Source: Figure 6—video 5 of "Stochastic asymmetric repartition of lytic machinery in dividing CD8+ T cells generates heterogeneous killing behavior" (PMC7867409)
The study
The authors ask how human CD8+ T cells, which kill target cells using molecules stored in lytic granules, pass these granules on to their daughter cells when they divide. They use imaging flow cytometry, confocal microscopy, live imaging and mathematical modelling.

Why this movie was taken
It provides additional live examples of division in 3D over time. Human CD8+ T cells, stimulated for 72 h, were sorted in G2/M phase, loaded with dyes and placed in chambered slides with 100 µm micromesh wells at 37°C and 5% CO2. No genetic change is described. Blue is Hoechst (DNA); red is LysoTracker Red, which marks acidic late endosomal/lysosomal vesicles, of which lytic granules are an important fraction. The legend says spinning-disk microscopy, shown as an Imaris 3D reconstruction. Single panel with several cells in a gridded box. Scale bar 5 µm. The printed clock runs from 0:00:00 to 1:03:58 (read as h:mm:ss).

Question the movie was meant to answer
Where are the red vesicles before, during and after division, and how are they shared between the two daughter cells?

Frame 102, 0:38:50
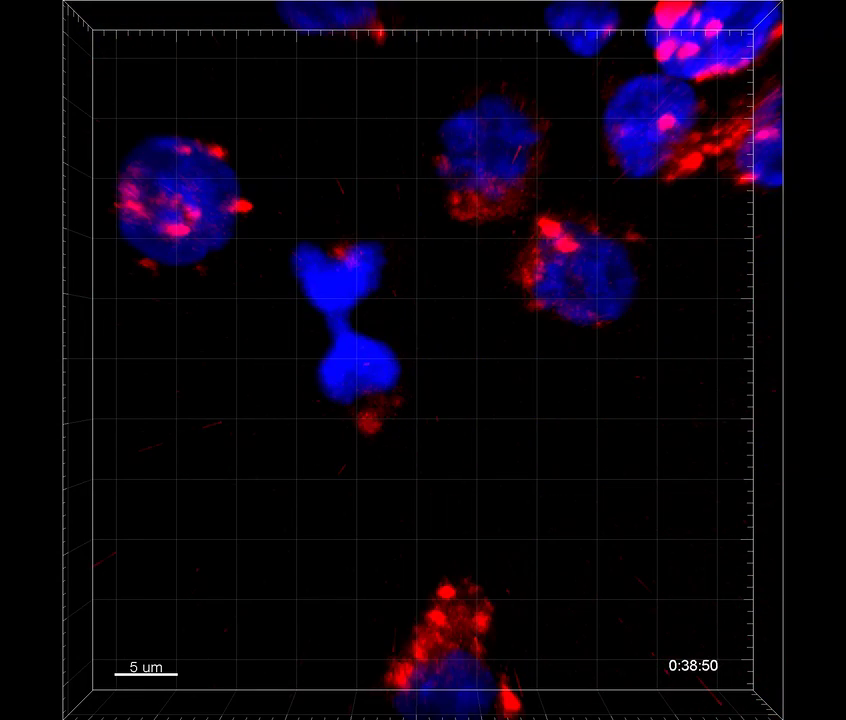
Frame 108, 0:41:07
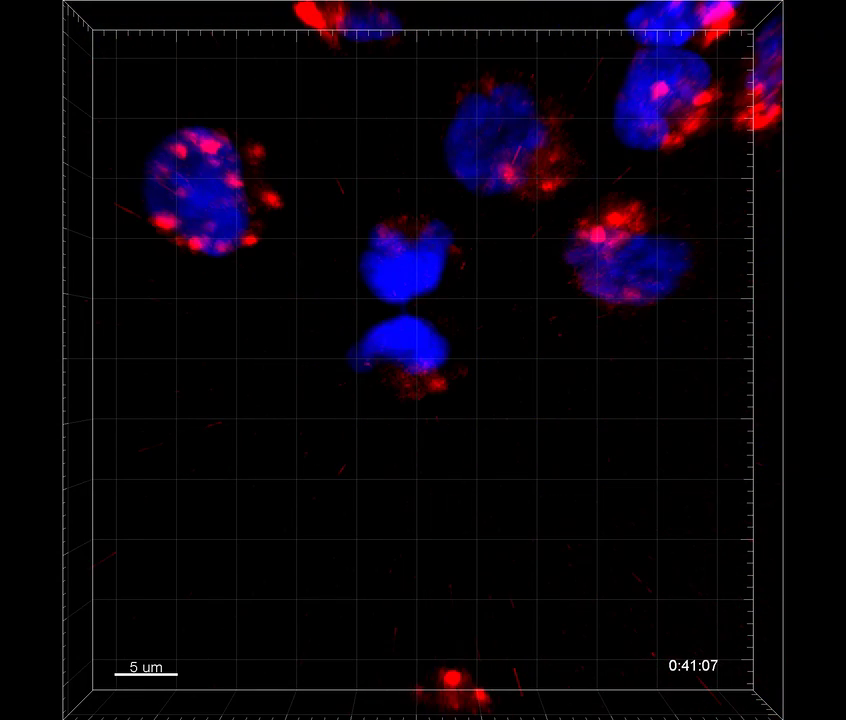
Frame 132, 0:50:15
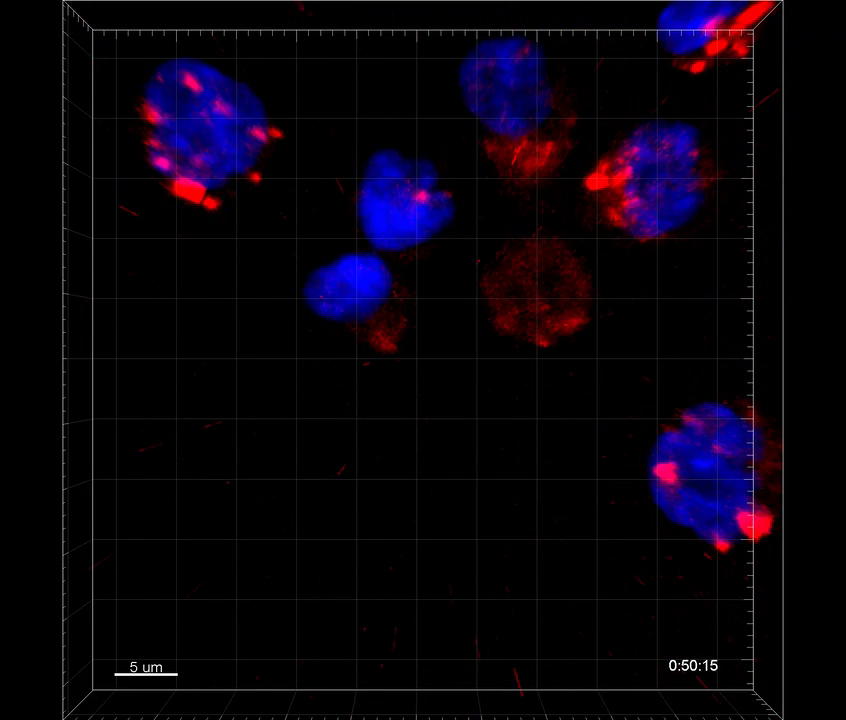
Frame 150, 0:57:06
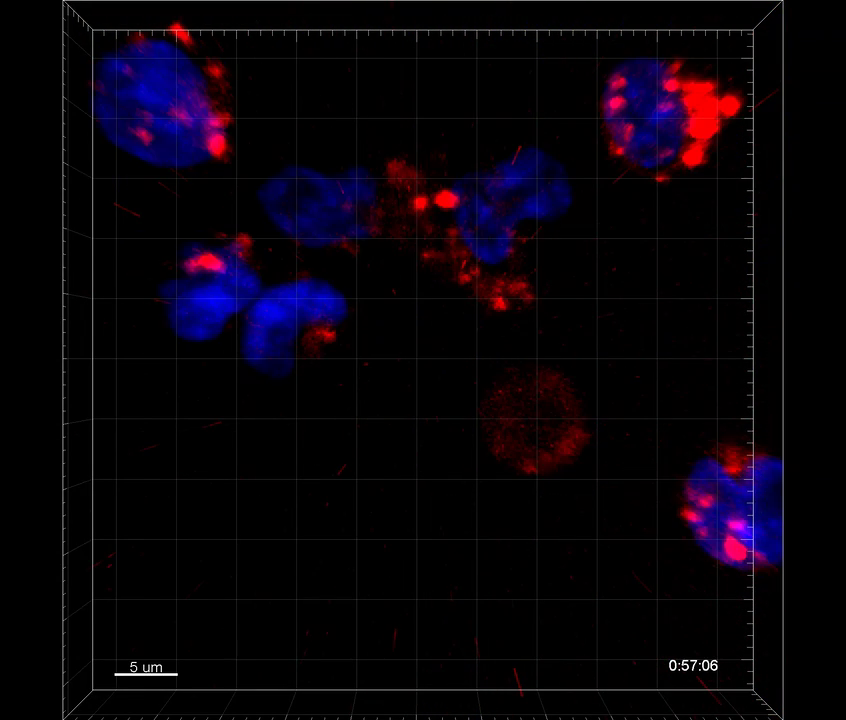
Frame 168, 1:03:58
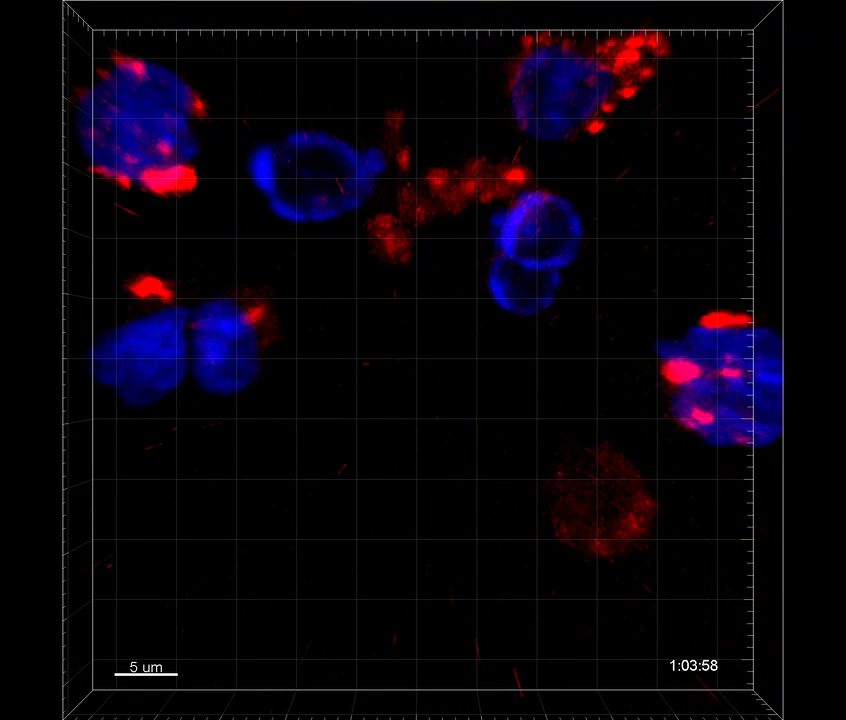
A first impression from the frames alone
Both sister nuclei hollow out together, passing through two-lobed shapes to bright Hoechst rims around dark interiors. Seen: about 40 min after anaphase, both daughters' dim nuclei deform (one two-lobed and bent at 0:59:23, the other with several hollow-looking compartments at 1:01:40). At 1:03:58 one is a single bright ring and the other two adjoining rings. The later pair and the upper-left cell keep filled nuclei in the same frames, so display settings do not explain it. Known: peripheral ring condensation is an early apoptotic chromatin stage, and strong confinement can also lobe nuclei. Inference: near-simultaneous onset in two separate-looking sisters suggests damage inherited from a shared mitosis, or a signal shared through a bridge, rather than two independent accidents. Neither sister has broken into fragments, and both moved shortly before, so a non-apoptotic change such as chromatin pressed to the lamina by swelling or a vacuole remains open. Late vesicle positions in this pair may belong to dying cells.

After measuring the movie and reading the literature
Two newborn sister T-cell nuclei hollow out together
In one pair of newly divided killer T cells, the DNA of both daughters moved to the edge of the nucleus about 45 minutes after division, which looks like the start of cell death, although no death marker was used and the movie stops there.

What cannot be tested comes first. This file has no death marker, membrane label, brightfield or raw slices, and ends as the rings appear. It contains one affected pair, so neither apoptosis nor a sister-specific cause can be proved.

The observation itself holds. In the last image, 2 of 2 sisters of the first division have dark nuclear interiors and bright rims; 0 of 5 other nuclei do. There are only 29 real images, 2 min 17 s apart, and clear rings in one. The fraction of dark interior pixels stays at or below 0.15 in both sisters up to 54:49, is 0.19 and 0.29 at 57:06, and 0.74 and 0.65 at 1:03:58; 37 measurements of other nuclei never exceed 0.15. The rim-to-core ratios of the final rings, 4.57 and 1.48, are the highest of 103.

Several measurements weaken the story. The ratio is near 1.0 at 57:06, but the same sisters had 0.93-0.95 earlier, and it fell at 1:01:40. Their summed blue signal mostly recovers after a dip. Vesicle signal gave conflicting trends. Late tracking steps are large. I therefore rest on the dark interior, the final rings and the peak Hoechst, which exceeds the sisters' own earlier range.

Early apoptosis is the best explanation, about 70%. It fits the rims, thick caps and knobs, and one unrelated cell in video 4 has an apoptotic-looking nucleus. Non-apoptotic chromatin movement to the nuclear edge is next. Normal migrating cells show lobes and thin rims in section, which may account for the shapes at 57:06-59:23 but not for the final emptiness. Simulation argues against folded filled nuclei but cannot separate a shell from a band.

Why both sisters changed together is untested. Inherited damage, shared surroundings, light on Hoechst and chance all fit. Other movies do not decide it: 0 of 4 show it, but only one follows daughters long enough and its blue channel is thresholded. The second pair is only about 25-27 min past anaphase.

Figure 6-figure supplement 1A uses this very pair as its uneven example and stops at 27:25, about 30 min before the darkening. Figure 6, the author response image and the reporting form do not show the event, and text searches found no mention. The nearest opened paper already reports correlated sister death times, r=0.54 in 93 leukemia pairs. What remains new is a single case. The early vesicle result stands; late positions in this pair should be read with caution.

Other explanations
1) Non-apoptotic movement of chromatin to the lamina (swelling, energy or osmotic stress, light damage, necrosis), about 18%. For: no fragmentation, deformation first, no brightfield. Against: neighbours under the same conditions unaffected; thick uneven caps. Untested. 2) Migration lobing with normal rim heterochromatin, about 7%. For: lobed shapes during movement; rim and lobes in normal-looking video 2 cells; ratios near 1.0 occurred earlier in these same sisters. Against: dark fraction 0.65-0.74 against at most 0.15 in 37 other measurements. It may still explain the shapes at 57:06-59:23. 3) Display, focus, bleaching or copied frames, about 2%: neighbours unchanged and darkening spans four real images. 4) One or both rings are not these sisters, about 3%, because of large late steps. Signal through a bridge: no blue or red bridge seen, membranes unlabelled, so not supported and not excluded.

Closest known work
Nearest opened: PMC6303304 (passages). Leukemia sister cells under vincristine have correlated times to death, r=0.54, 93 pairs, against r=0.05 for 129 unrelated pairs. Same: related death timing in sisters. Differs: drug, cell type, no nuclear rings. Left as new: only an anecdote, one human CD8 T-cell pair with ring-like nuclei in both within a few minutes, with death unproven. PMC3880260 (passages): lymphocyte tracking in B cells; states that division and death are heritable and that some dying cells fluoresce more strongly. PMC6426761 (passages): a CD8 T-cell model with inherited death times, no imaging. PMC11468280 (passages): recommends about 8 ng/ml Hoechst for live imaging, reduced proliferation at 57 nM; different cells and exposure, and dye left in the medium. PMC10509460 (abstract only): SiR-Hoechst plus light gives anaphase bridges and DNA damage. Ring condensation as an early apoptotic stage is established knowledge; I did not find a usable passage in an opened paper (PMC8583586 a check, PMC2713420).

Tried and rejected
Copied frames as cause: rejected, four distinct images. Display, focus, bleaching: rejected, neighbours stay filled. Folded filled nuclei: simulation does not exceed 1.0. Rise in summed blue as evidence of compaction or dye uptake: withdrawn, mainly recovery after a dip. Rim/core ratio as proof of onset at 57:06: withdrawn, earlier values overlap; the dark fraction supports that onset instead. LysoTracker loss: two measures disagree, not claimed. Second pair as matched control: too young. Other movies as controls: too short or thresholded. Bridge in this pair: none seen; the second pair has a blue neck at 38:50 yet stays filled. The diffuse red, Hoechst-free sphere present from about 0:48 may be a ghost or debris; not pursued.

